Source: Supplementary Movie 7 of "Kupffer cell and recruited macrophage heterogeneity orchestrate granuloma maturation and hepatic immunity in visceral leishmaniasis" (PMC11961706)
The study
The authors infect mice intravenously with the parasite Leishmania infantum and follow liver macrophages, including resident Kupffer cells, and the granulomas (clusters of macrophages and other immune cells) that form over weeks. They ask where these cells sit relative to the sinusoids, the small blood vessels of the liver.

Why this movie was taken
It is live imaging of the surgically exposed liver of an anaesthetised wild-type mouse, 6 weeks after infection (late stage). Antibodies were injected into the bloodstream: Ter119 marks red blood cells (red), F4/80 marks macrophages (green), and CD31 marks sinusoids and other liver vessels (blue). Single panel, confocal mode, 25x objective. It is the animated version of Movie 6, so the view may move or zoom. Scale bar 100 µm in the first and last frames; printed clock from 0:00:00 to 0:01:17, read as h:mm:ss. The frame interval is not stated, and playback may not be uniform.

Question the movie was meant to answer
Where are red blood cells, how do they move relative to vessels and macrophages, and is there any sign of vessel damage?

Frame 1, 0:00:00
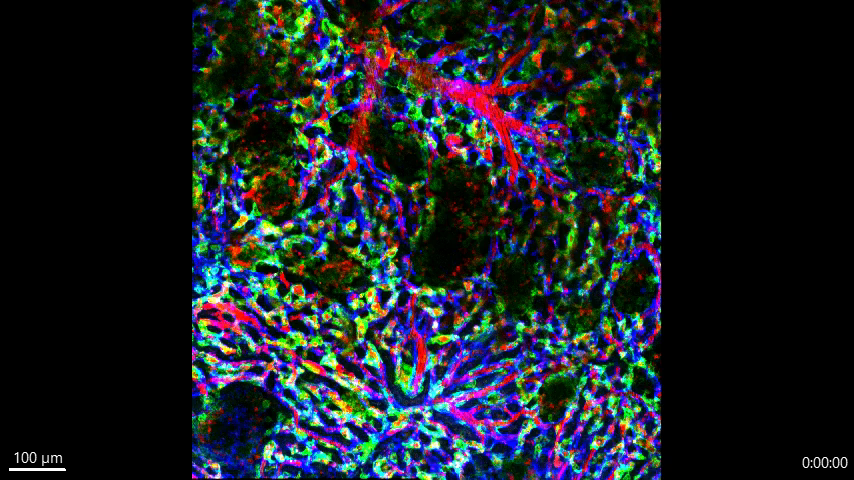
The infected liver is perfused but patchily remodelled: red cells fill its larger vessels, while rounded areas have lost the regular sinusoidal mesh. Normally, blood enters from portal venules, percolates through sinusoids between plates of hepatocytes (the unlabelled gaps here) and drains into central venules. Kupffer cells sit within sinusoids, where they capture particles and aged red cells. In *L. infantum* infection they host the parasite, and granulomas form around infected macrophages.

Ter119 fills a branching vessel continuously, with streaks along its axis that suggest flow, though one frame cannot prove it. Elsewhere, CD31-lined sinusoids converge radially, probably on a venule. F4/80-positive macrophages crowd this network, and many surround or overlap Ter119 signal, which could mean engulfed red cells, adherent ones or cells merely stacked in depth.

The rounded areas, some roughly 100 µm across, have little CD31 and weak F4/80, and are probably granulomas, although poor access of blood-borne antibody or focal depth could also darken them. Ter119 spots lie inside several, and in the close-up they partly ring one. These may be red cells outside vessels, within macrophages or in poorly labelled channels. The movie can test which red cells flow and which stay put; stationary ones would suggest trapping, uptake or leakage, but would not alone prove vessel damage.

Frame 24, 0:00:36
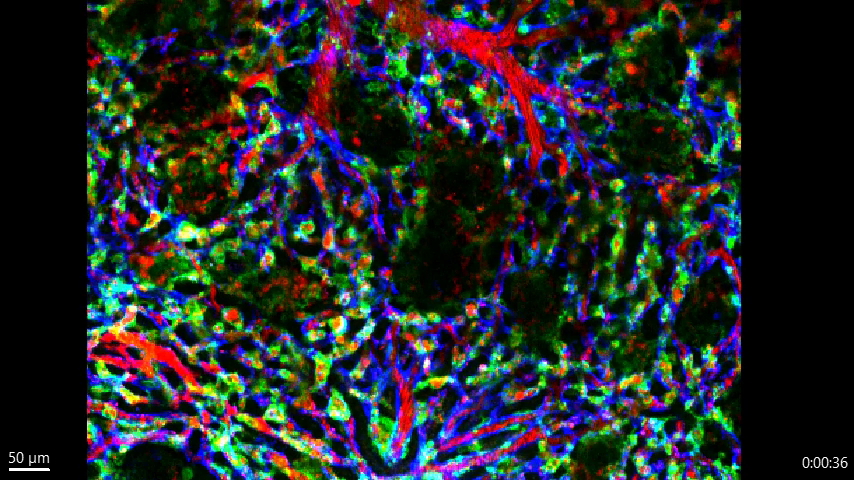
The liver shows two red-cell populations: one passing through open vessels, the other held in place for at least 36 s. The branching vessel and the sinusoid bundle stay filled with Ter119 while their fine streaks and brightness vary, which fits flow too fast to follow single cells from image to image. A thin channel beside one granuloma-like area also fills unevenly, probably as red cells pass through.

By contrast, several F4/80-rimmed cells keep a Ter119-positive core in the same place relative to their neighbours. This persistence makes chance overlap with passing cells less likely and favours uptake or firm adhesion, although separating the two needs depth information. Ter119 patches also persist inside the granuloma-like areas, suggesting retained red cells or material, while the partial ring around one looks more broken, perhaps through focus drift.

No Ter119 front spreads from a vessel, so there is no visible active bleeding; earlier leakage remains possible. The structures look larger only because the view zooms in.

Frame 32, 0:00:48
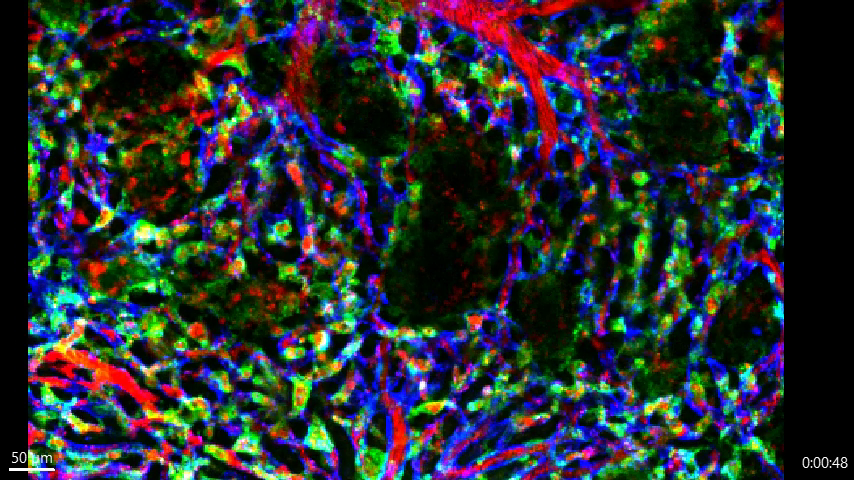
Flow through the small sinusoids is intermittent, while the red-cell signal associated with macrophages stays put. Beside a granuloma-like area, a thin channel holding a short Ter119 column at 0:00:36 largely empties within about 4 s, and nearby narrow channels later gain Ter119 streaks. This fits red cells passing in brief trains through narrow or partly obstructed sinusoids, although small focus shifts could contribute. The larger vessels stay filled throughout, so their supply seems uninterrupted, but bright, continuous filling cannot by itself separate fast flow from congestion.

Against this turnover, a rounded F4/80-rimmed cell near the granuloma edge keeps its Ter119 core, as do several others, now for 48 s. That strengthens the case for capture or firm adhesion, with engulfment still unproven. Ter119 patches inside the granuloma-like areas also neither stream out nor spread, so they behave like retained red cells or debris rather than perfused blood. No fresh leak from a vessel is visible.

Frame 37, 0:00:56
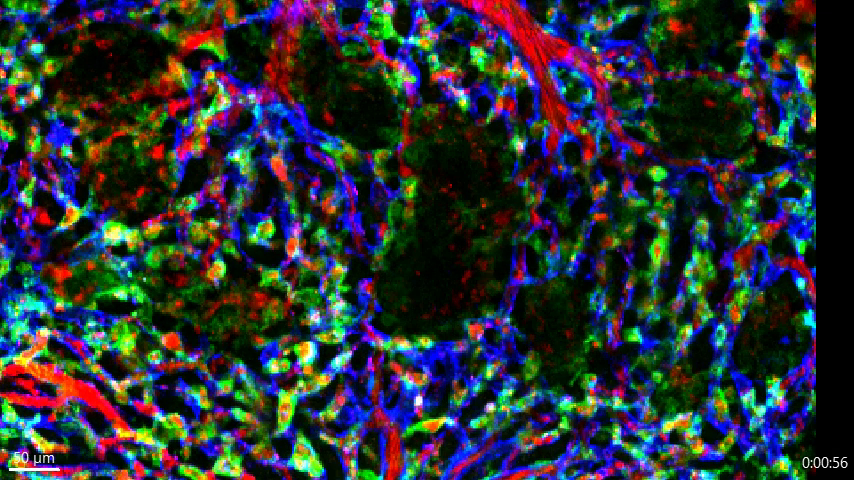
Red cells keep passing in brief trains through sinusoids that skirt the granuloma-like areas. Beside the large filled vessel, a narrow curved channel carries a Ter119 streak at 0:00:48, fades over the next few seconds, refills clearly by 0:00:54 and is still partly filled at 0:00:56. Loss and return in one channel argue for intermittent perfusion rather than permanent blockage, perhaps as leukocytes, swollen macrophages or shifting pressures briefly limit entry, though focus drift may contribute. Thin channels beside the branching vessel and along one granuloma's border also gain Ter119, suggesting that blood still reaches its edge.

Just next to the curved channel, a rounded Ter119-bright cell and several F4/80-rimmed cells with Ter119 cores keep their places. Red cells moving past these fixed signals point to local retention, not general stasis. Within the granuloma-like areas, Ter119 remains patchy; a faint patch emerging at one margin has no visible track from a vessel, so focus change is likelier than fresh leakage.

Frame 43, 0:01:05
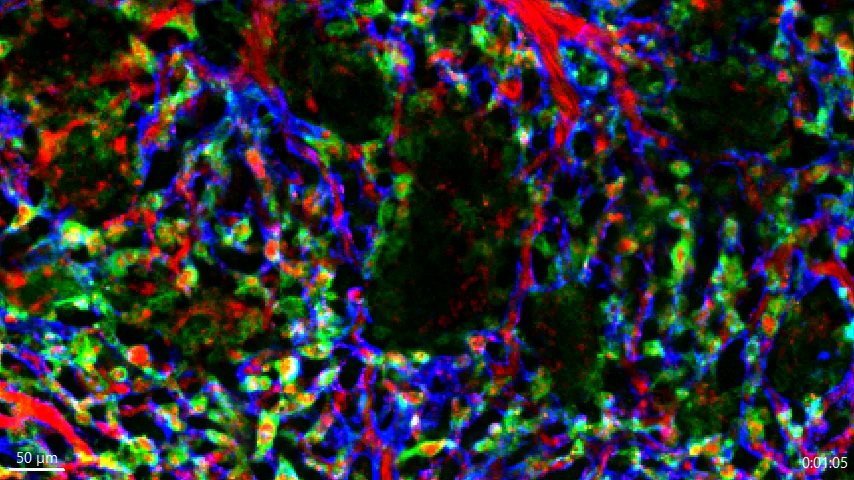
Red cells reach right along the granuloma margins without visibly entering the cores. The CD31-lined sinusoid flanking the large central granuloma-like area carries little Ter119 for most of this interval, then fills along more than 100 µm by 0:01:05. The filling is too fast to show its direction. A smaller granuloma-like area is bordered by a vessel arc that stays filled, while a connecting branch fills further and a short streak appears late beside an F4/80-positive cell. Blood is probably being rerouted around these lesions through channels that open and close briefly, though focus drift could add to the change.

That F4/80-positive cell keeps its Ter119 core as red cells pass it, as does an elongated macrophage in a nearby sinusoid, again favouring capture or firm adhesion. Inside the smaller lesion, a CD31 spot stays put, perhaps a vessel remnant or a CD31-bearing leukocyte.

Near the venule-like convergence, a Ter119 wedge with no CD31 border brightens from about 0:58 along the margin of another granuloma-like area. It could be a poorly labelled channel filling, red cells outside a vessel or deeper blood drifting into focus. Ter119 does not rise in the core beside it, so no leak into the lesion is visible.

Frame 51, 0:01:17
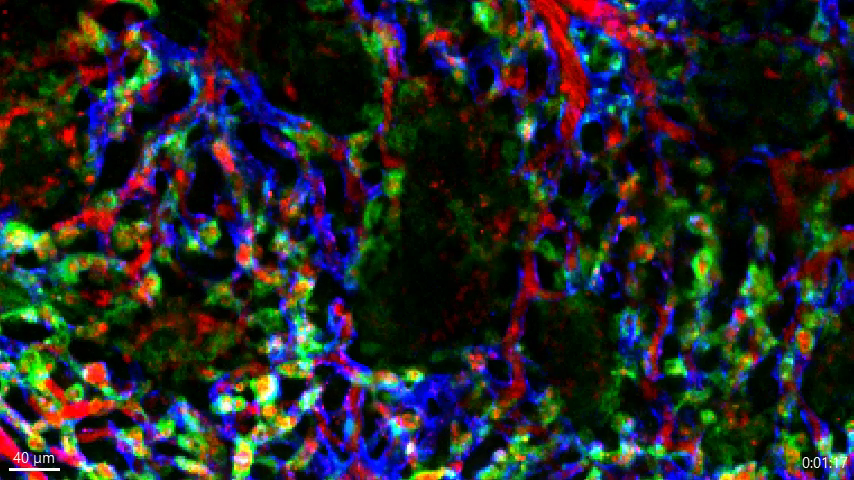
Red cells continue to pass in pulses around the granuloma-like areas, while macrophage-associated Ter119 stays put. The CD31-lined sinusoid beside the central lesion carries less Ter119 at 0:01:10, then refills by 0:01:16 along with a short side branch. A broad vessel to one side shows Ter119, loses it by about 0:01:11 and regains it by 0:01:14. Nearby macrophages keep their pattern from second to second, so flow explains such fast changes better than tissue motion, although a slow drift continues. Beyond the smaller neighbouring lesion, a blurred Ter119 patch covers about 1,000 µm² from 0:01:06 to 0:01:09 and has mostly gone by 0:01:13. Leaked cells would not clear so quickly, so this is probably blood passing through sinusoids.

Elsewhere, a sinusoidal junction fills by 0:01:10 and stays filled beside a short curved Ter119 column that barely moves, so some channels are probably stalled. The Ter119 wedge on the other lesion's margin reaches about 1,100 µm² by 0:01:08 and then stops growing, with no rise in the core. A persistent Ter119-bright body is roughly 20 µm wide, far larger than a mouse red cell (about 6 µm), suggesting a macrophage loaded with red cells or a clump.

Over 77 s, the evidence favours patchy flow and local red-cell retention. It shows no clear active bleeding, but cannot exclude earlier or subtler vessel damage.

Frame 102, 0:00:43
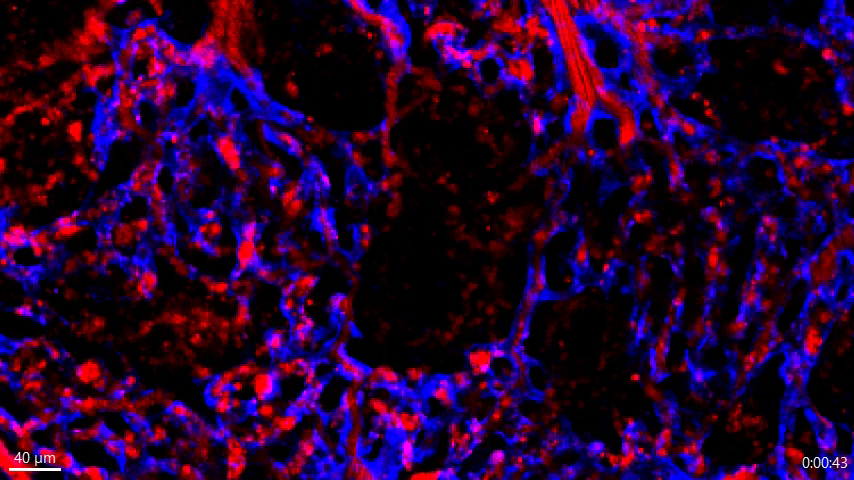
The clock now runs backwards and F4/80 display is switched off, so this is a replay of the same 34 s, not macrophage loss or flow reversal. Read in true time order, the sinusoids turn over their red cells: two CD31-lined channels near the venule-like convergence carry Ter119 in short bursts around 0:48 to 0:53, then hold much less by 1:08. A nearby short curved channel does the opposite, gaining Ter119 from about 0:46, filling by 0:58 and still holding it at 1:17. The stalled column noted earlier may therefore have formed during the recording, as red cells packed behind a narrowing. However, CD31 at the same spot falls by about half as the column appears, so the focal plane sliding from a wall into an already filled lumen is equally possible.

Without F4/80, many retained Ter119 bodies still appear compact and lie against or between CD31-lined walls. This fits capture within sinusoids, though overlap in depth remains possible. Sparse Ter119 inside the central granuloma-like area has no clear CD31 boundary, which could mean extravascular red cells or debris, but no leak is seen delivering it.

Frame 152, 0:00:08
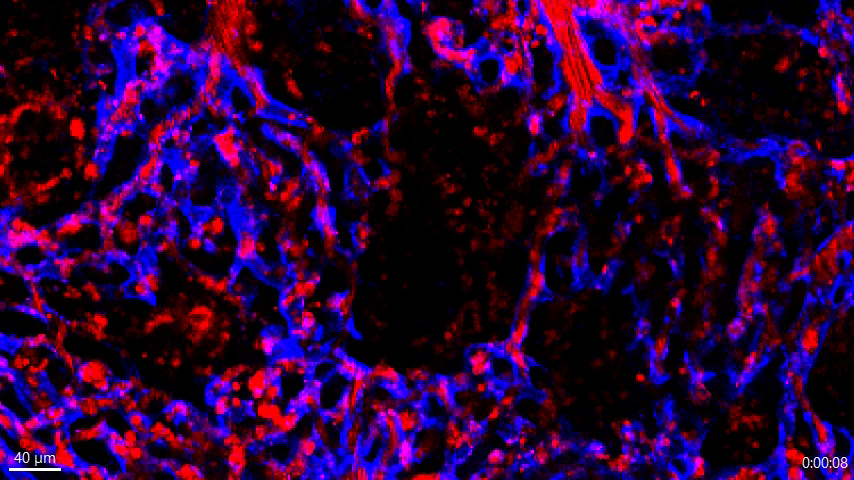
Read in true time order (0:08 to 0:43, as the replay still runs backwards), the sinusoids near the venule-like convergence empty and refill while neighbouring red-cell bodies stay fixed. At 0:08, Ter119 extends along a long oblique channel. Its filling then becomes patchy, its upper part fills strongly again by 0:38, and that stretch is largely clear at 0:43 while its CD31-lined wall remains. A second branch holds Ter119 at 0:08, has nearly emptied by 0:20, refills for about 3 s from 0:21 and then stays mostly clear. Branches sharing this convergence are therefore perfused out of step, probably because each meets its own local resistance.

Two compact Ter119 bodies beside these channels keep their places throughout, supporting retention, though overlap with CD31 does not prove they are inside the lumen. Inside a granuloma-like area, a curved Ter119 patch becomes more diffuse after 0:08; nearby CD31 outlines change too, so focus or tissue motion is likelier than spreading blood. No leak is visible.

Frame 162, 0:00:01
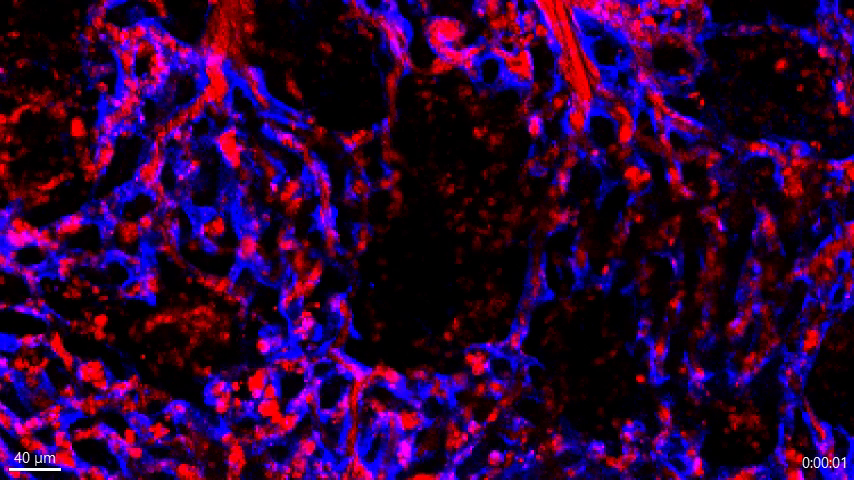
Read in true time order (0:01 to 0:08), red cells shift between neighbouring branches of the venule-like convergence within seconds. Dense Ter119 packs the central junction from 0:01 to 0:04. The branch beside it shows mostly bare CD31-lined wall at 0:01 to 0:02, fills for about a second at 0:03, empties at 0:04 and is filled again from 0:05, by when the junction signal has thinned into streaks. A short channel just below flashes with this branch and also holds Ter119 from 0:05 to 0:08, so the two probably receive the same trains of cells. Small pressure differences or transient plugging may redirect the flow, though its direction cannot be read and focus motion may contribute.

The sinusoid bordering the large granuloma-like area carries little Ter119 until it fills by 0:08, again showing intermittent supply at the margin. The compact bodies below the convergence stay fixed throughout.

Inside the smaller granuloma-like area, the curved Ter119 patch is diffuse at 0:01, sharpens by 0:08 and later blurs again. That reversal further favours focus change over spreading blood, and no leak is visible.

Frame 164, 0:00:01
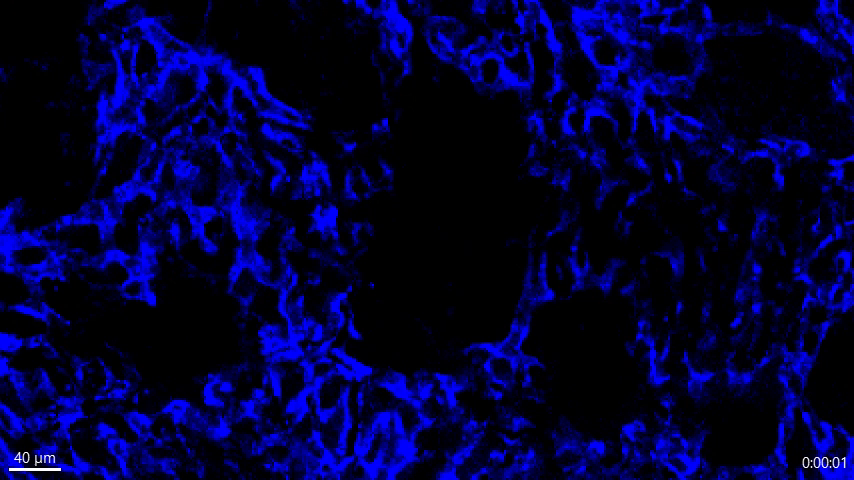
The endothelial network is the only thing shown now: the replay has returned to the start and Ter119 display is off, so the red cells have not gone. CD31 outlines a dense, irregular sinusoidal mesh that stops at the rounded granuloma-like areas. The central one spans roughly 100 by 200 µm with almost no CD31 inside, and a continuous sinusoid runs along one flank. Granuloma growth probably displaced or replaced the mesh, though poor antibody access or focal depth could also hide vessels.

Several compact Ter119 bodies near the convergence prove to occupy small CD31-bordered gaps. These could be sinusoid lumens seen in section, which fits intravascular retention, but hepatocyte spaces are bordered the same way.

The streaked, red-cell-filled vessel feeding or draining the convergence also has little CD31 along its wider part. Missing CD31 therefore does not prove that Ter119 is extravascular, which weakens that reading of the lesion cores. The CD31 map alone shows no clear wall rupture.

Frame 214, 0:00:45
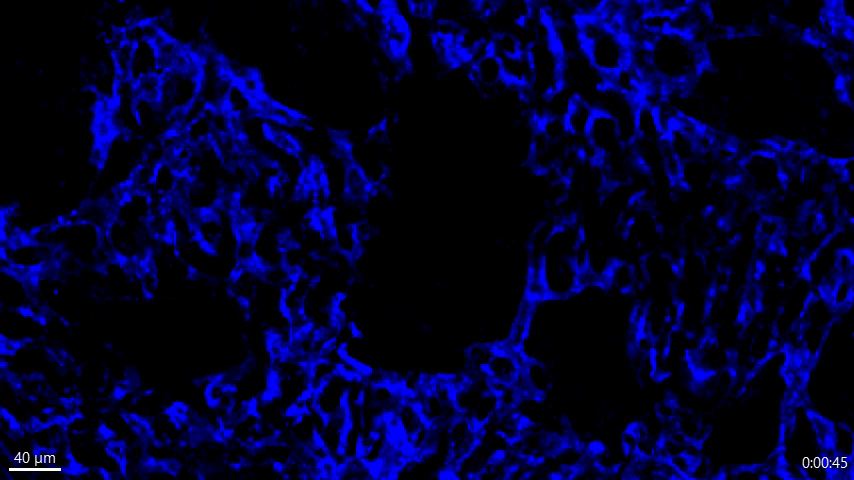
The sinusoidal endothelium keeps its overall layout for 44 s while the optical section through it slowly shifts. CD31 walls change across the whole field: patches beneath the convergence blur into thinner outlines around oval gaps, and parallel sinusoids beyond the smaller granuloma-like area sharpen. Endothelium is unlikely to remodel so widely in under a minute, so slow tissue drift is the better explanation.

The sinusoid flanking the central lesion is faint at 0:16, strengthens by about 0:22 and by 0:45 shows two walls and a fork around an oval gap. Part of this follows its blood: over these same seconds, its CD31 weakens when Ter119 fills the lumen and returns as it empties. Passing red cells may mask the label, or the plane may move between wall and lumen. In the first pass, the F4/80 pattern of nearby macrophages barely changed from one second to the next, so flow explains the fast swings better than motion, while drift explains the slow sharpening.

The lesion cores stay almost free of CD31 throughout, which makes a chance gap in one plane less likely, though poor antibody access remains possible. No margin visibly tears open.

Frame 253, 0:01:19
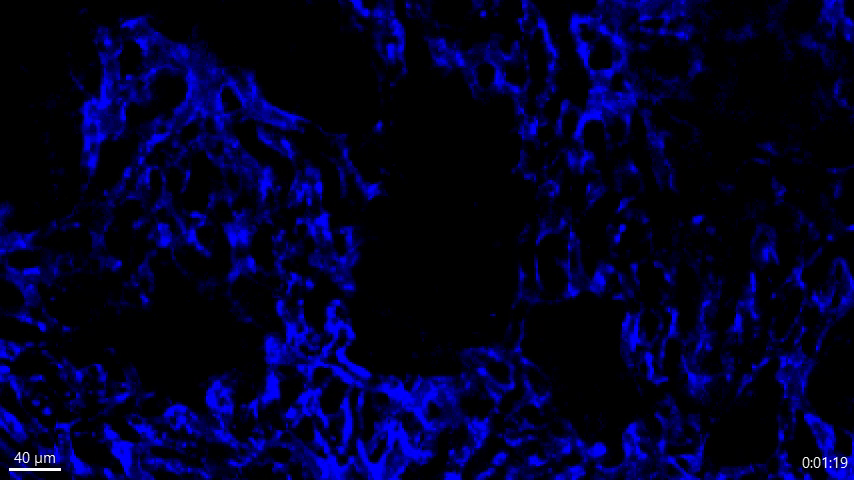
The sinusoidal endothelium stays in place while the plane cutting through it shifts further, mostly after about 1:07. CD31 fades around the lesion on the far side of the central granuloma-like area and along the central lesion's flanking sinusoid. Yet a channel at the central lesion's lower edge sharpens into paired walls, and near the convergence CD31 broadens into a sheet beside a rounded, roughly 30 µm opening. Losses in one region and gains in another suggest tissue tilt or drift rather than endothelial loss or bleaching. The sheet is probably a vessel wall cut at a shallow angle.

The flanking sinusoid's CD31 falls steadily by more than half between about 1:05 and 1:18, around when its Ter119 was seen to refill. A plane slipping from the wall into the lumen would dim CD31 and reveal more blood in just this way, so that late refill is weaker evidence of returning flow than the one-second swings seen earlier.

The central core stays almost free of CD31 as the plane shifts, suggesting this absence extends some way in depth. No wall visibly ruptures, but fading margins limit that check.

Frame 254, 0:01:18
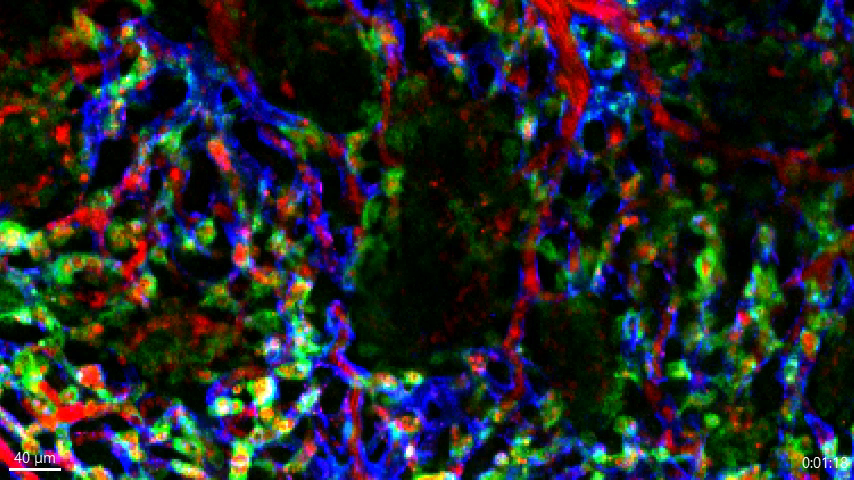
The tissue itself changes little over this second; Ter119 and F4/80 are displayed again, so red cells and macrophages can be placed against the CD31 walls. Strongly F4/80-positive macrophages lie along the sinusoids around the lesions, while the cores show only weak F4/80, from fewer such cells, lower expression or poor antibody access.

Near the lesion below the convergence, a curved F4/80-positive body holds several separate Ter119 spots, each close to red-cell size. That favours macrophages taking up several red cells, though neighbouring cells and overlap in depth could look alike.

A Ter119 column runs from the large branching vessel along the central lesion's flank, where CD31 is weak, so blood occupies a lumen whose wall is poorly outlined. The central core instead holds scattered specks, and the neighbouring lesion a diffuse arc, both without CD31 borders. These could be extravascular red cells, debris or unlabelled channels; no active leak is visible.

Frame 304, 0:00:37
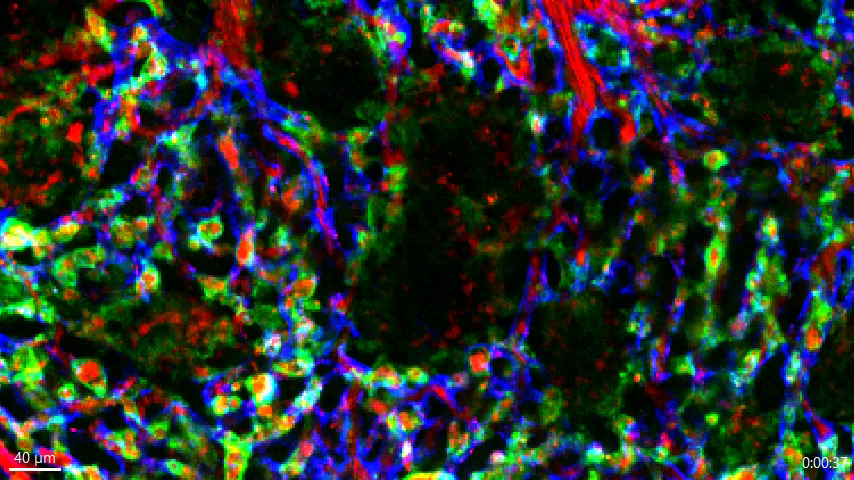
Read in true time order (0:37 to 1:18, as the replay runs backwards again), red cells begin to pack beside a macrophage that already holds its own Ter119 core. The short curved channel below the convergence is almost empty at about 0:44, fills by 0:57 and stays filled to 1:18. Its lower end meets an F4/80-rimmed cell present throughout, so that macrophage may be narrowing the sinusoid, though a focal shift could also bring the column into view.

Two elongated Ter119 bodies nearby keep their places for all 41 s. With F4/80 displayed, they overlap it only partly and lack a complete rim, so plugs of red cells lodged in sinusoids remain as plausible as engulfment. A neighbouring rounded macrophage is clearer: F4/80 encircles its Ter119 core, which later dims as the plane shifts.

The central lesion's flanking sinusoid gains Ter119 late, while the core's specks neither join it nor spread, again showing no active leak.

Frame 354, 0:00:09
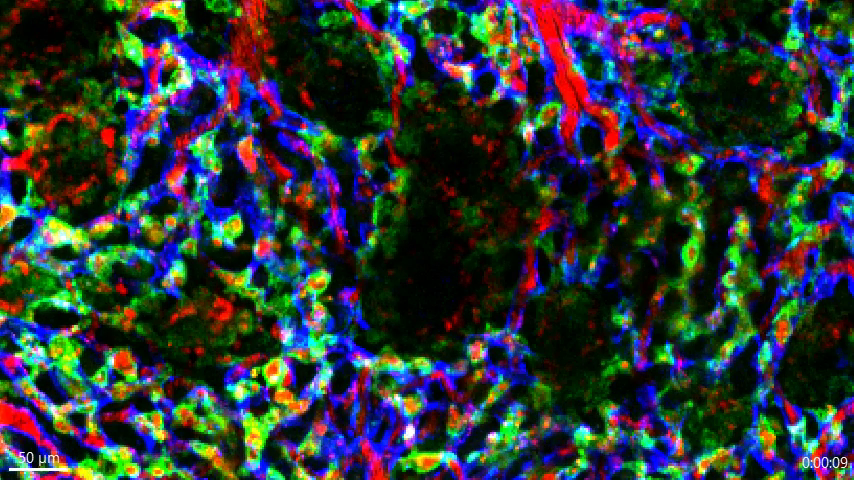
Read in true time order (about 0:02 to 0:37, as the replay runs back almost to the start and then forward), sinusoids exchange their red cells while macrophages beside them keep theirs. Both branches of the venule-like convergence carry Ter119 early. One has largely cleared by about 0:30 and the curved one is dimmer by 0:37, both with CD31 walls still outlined. The central lesion's flanking sinusoid fills by 0:09 and thins soon after.

Next to these channels, the rounded macrophage keeps an F4/80 rim around its Ter119 core throughout. The two elongated bodies also stay put, but early on they overlap F4/80 and CD31 more broadly, especially the lower one. Macrophage uptake thus gains some support over a bare red-cell plug, though stacking in depth remains possible.

In the neighbouring lesion, Ter119 forms a broken ring around a weakly F4/80-positive core, with a fixed bright body at its margin. The arcs neither flow nor spread, so retained red cells or debris are likelier than active leakage.

